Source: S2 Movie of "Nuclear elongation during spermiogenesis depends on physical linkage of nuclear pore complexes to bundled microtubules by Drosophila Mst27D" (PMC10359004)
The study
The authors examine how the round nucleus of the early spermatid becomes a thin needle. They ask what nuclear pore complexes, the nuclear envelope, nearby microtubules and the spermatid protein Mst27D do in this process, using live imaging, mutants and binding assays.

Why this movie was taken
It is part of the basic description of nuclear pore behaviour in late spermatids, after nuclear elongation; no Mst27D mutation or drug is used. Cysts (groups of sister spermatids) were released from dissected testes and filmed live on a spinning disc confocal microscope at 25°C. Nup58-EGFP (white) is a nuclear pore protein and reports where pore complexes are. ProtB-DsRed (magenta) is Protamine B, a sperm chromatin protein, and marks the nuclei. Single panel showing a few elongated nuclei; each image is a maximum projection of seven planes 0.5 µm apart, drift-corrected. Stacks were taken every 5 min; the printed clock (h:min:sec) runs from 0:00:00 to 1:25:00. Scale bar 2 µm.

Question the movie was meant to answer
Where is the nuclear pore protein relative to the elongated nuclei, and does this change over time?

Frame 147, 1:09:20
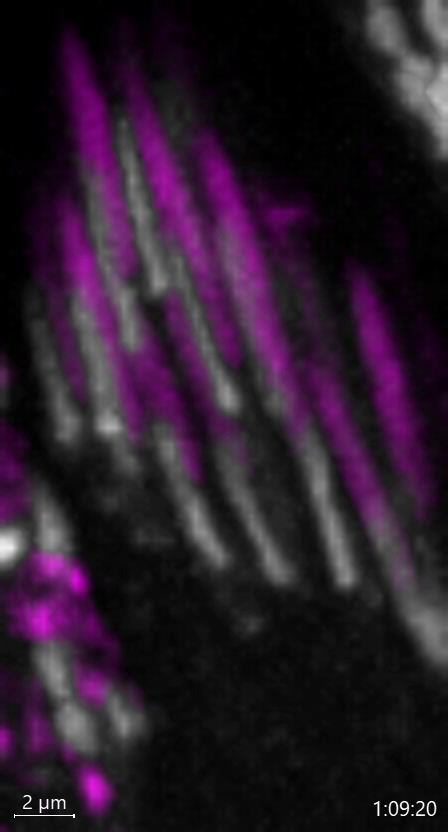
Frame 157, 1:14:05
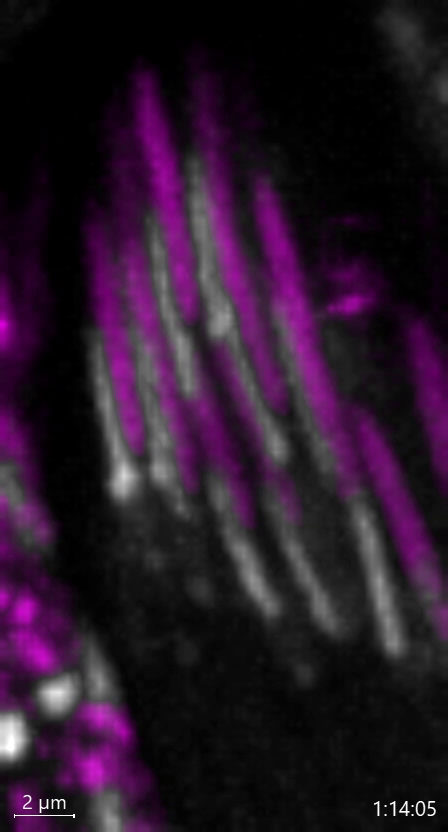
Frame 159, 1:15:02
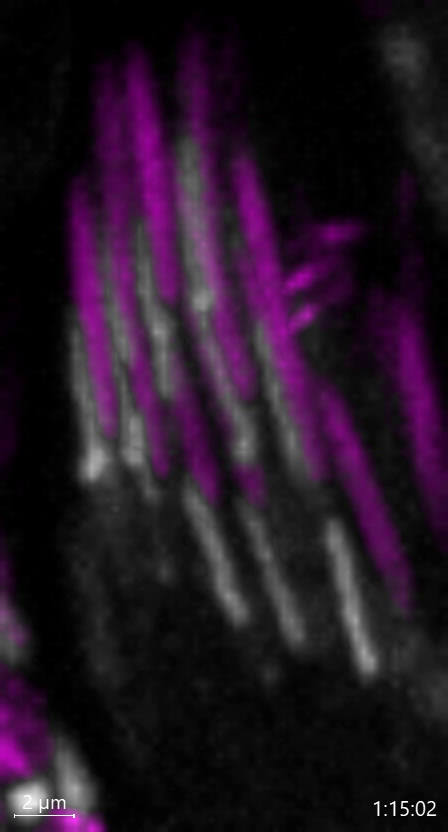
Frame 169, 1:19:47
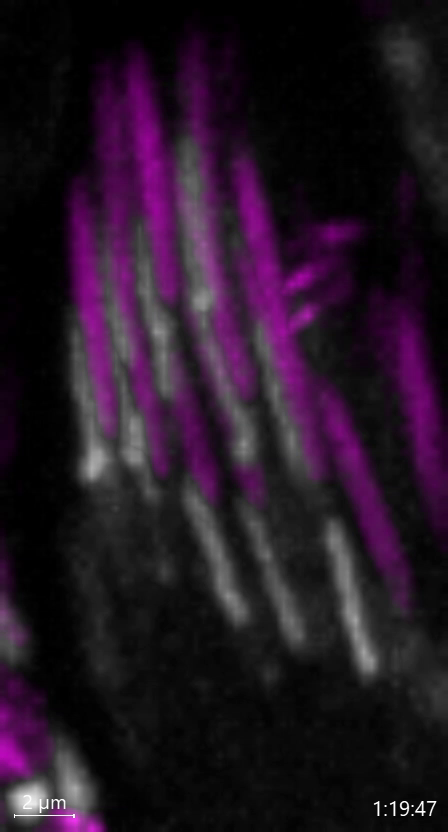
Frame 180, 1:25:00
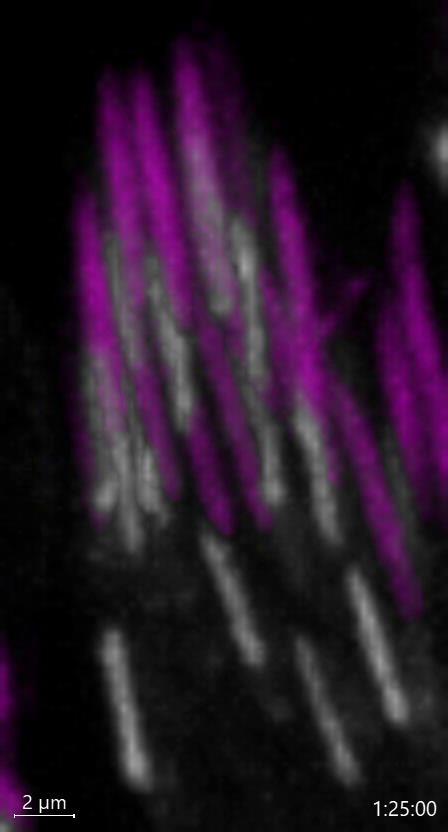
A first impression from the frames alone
One pore band jumps about 3.4 µm along its own axis in the last interval while its neighbours barely move. Seen: between the 80-min stack (e.g. frame 174) and the last stack (frame 180), the middle Nup58 rod is displaced by about 3–3.5 µm toward the probable tail end and stays about 5 µm long. The rods flanking it move only about 0.4–0.7 µm and a separate inner rod about 1.2 µm. Chromatin ends shift by tenths of a micrometre, so whole-cyst drift cannot explain it. Inference: slow creep (about 0.1 µm/min earlier) may be followed by an all-or-none release, with a tether failing or the last link to the compacted nucleus being cut, after which the band is free to travel. Each spermatid would trip its own switch. The caveat is serious: this is one event in one 5-min gap, and another sister's rod could have replaced the first.

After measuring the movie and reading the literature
One pore band abruptly leaves its sperm nucleus
In a live fly spermatid bundle, one of four strips of nuclear-pore membrane (1 of 4) moved about 3.3 µm tailward within 5 minutes after creeping only about 1 µm in the previous 20, while the other three moved 0.3 to 1.2 µm; it is a single event whose cause was not tested.

Three tests this claim needs cannot be run here: denser sampling, identity from the original z-stacks, and any perturbation. What follows rests on 1 event.

As a fly spermatid finishes shaping its nucleus, it strips off the part of the nuclear envelope that carries the pores. Nup58-EGFP shows those strips as rods about 5 µm long, sliding tailward off the chromatin. The file has 18 real time points; the last is a single frame.

Between 80 and 85 min, 1 of 4 tailward rods moved 3.3 µm along its axis; the others moved 0.3, 0.8 and 1.2 µm and chromatin less than about 0.25 µm. Against nearby chromatin, the rod's earlier 5-min steps were -0.1, 0.1, 0.5 and about 0.6 µm (up to 0.9 with other chromatin patches), then 3.2. It was creeping and speeding up, not parked. The first reader's observation is confirmed.

A swapped rod is unlikely but not excluded. The imaged depth did shift around this time, since two other rods brightened. Yet this rod kept its length, tilt, width and dimness, its old site emptied, and its new site held no ghost before. The paper's single optical sections show it at 75 and 85 min. Identity: about 90%, inferred.

The switch interpretation is only partly supported. The gap beyond the apparent nucleus went from about 0.7 to 3.8 µm, which fits detachment. But of 2 bands seen opening a gap, the other did so gradually, about 0, 1.3, 2.0 and 3.1 µm over 15 min, though its nucleus is not certain. The free left band moved only 1.2 µm. The right rod also made a 1.8-µm step at 60-65 min, during a bundle shift. So losing contact does not by itself produce a jump, and graded transport that varies between spermatids remains a strong rival. Tether, cut and motor are untested.

The source paper already reports detachment as a single large vesicle and displacement along the axoneme. S7C shows a band in contact at 60 min and separate at 70; S7D shows sister bands at unequal stages. Fig 1B draws the separation; Fig 5A and S11 are fixed material. S7B omits the 80-min state. No kinetics appear in the passages, figures or papers read. Neither of the 2 other movies opened can test it.

What remains is small: in one band the known detachment was caught as one large movement while three sister bands moved little.

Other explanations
1. Rod replacement: one rod leaves the 3.5-µm projected depth, another enters. For: depth shifted around then; the left rod is only a blurred ghost at 75 min (26 vs 85 at 80 min) and an upper right rod rises from 45 to 105 between 80 and 85 min. Against: inner, middle and right rods change peak by 8% or less; no ghost at the new site before or the old site after; tilt, length, dimness and lateral offset match; S7B single sections show the middle rod at both 75 and 85 min (panels 40 and 50). About 10%.
2. Graded, individually variable transport with no switch. For: the four displacements are 0.3, 0.8, 1.2 and 3.3 µm, the right band's gap grows without a jump, the middle band was already accelerating, and the right rod also stepped 1.8 µm at 60-65 min. Against: the last step is about six times the one before it by the local patch, about four times by the others. About 40%; compatible with the best explanation, which does not need a switch.
3. Drift or bundle shear: chromatin shift below about 0.25 µm, rods on both sides nearly still. Below 3%.
4. Frame or splicing artefact: the last stack is one frame, but the same state appears as a single section in S7B. Below 2%.

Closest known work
Nearest, opened: PMC10359004 (the source). Same: detachment as one vesicle and onward displacement, and unequal stages visible in S7D. Left as new: only that in 1 band the largest movement fell within one 5-min interval while 3 other bands in the cyst moved 0.3-1.2 µm. Others opened by word search: PMC10645079 (review; waste bag, no pore-band kinetics found), PMC7765066 (pores cluster beside the dense complex earlier; no shedding dynamics found), PMC11423811 (nucleus-centriole attachment; no pore-envelope release found), PMC13564941 (cites the source for pore-microtubule linkage). PMC13142455 not opened (nucleoporins in centriole attachment, by its abstract).

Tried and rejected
Added after the check: tracking against local chromatin and gap by half-maximum. It confirmed the step but went against my earlier wording that the band stood still for 20 min; that is true only relative to the inner rod, so it was withdrawn. It also showed the right band's gap opening without a jump. Drift as explanation: rejected. Swapped-rod ghost search: none found, while the same measure finds the left rod's ghost at 75 min. Left rod's sudden appearance at 80 min as a second jump: rejected, a blurred rod is already there at 75 min. Right rod's 1.8-µm step at 60-65 min: not excluded as a real step, but the bundle shifted about 3 µm then and chromatin patches disagree (1.8-3.7 µm), so not counted. S5 and S6 as replicates: wrong stage or marker.

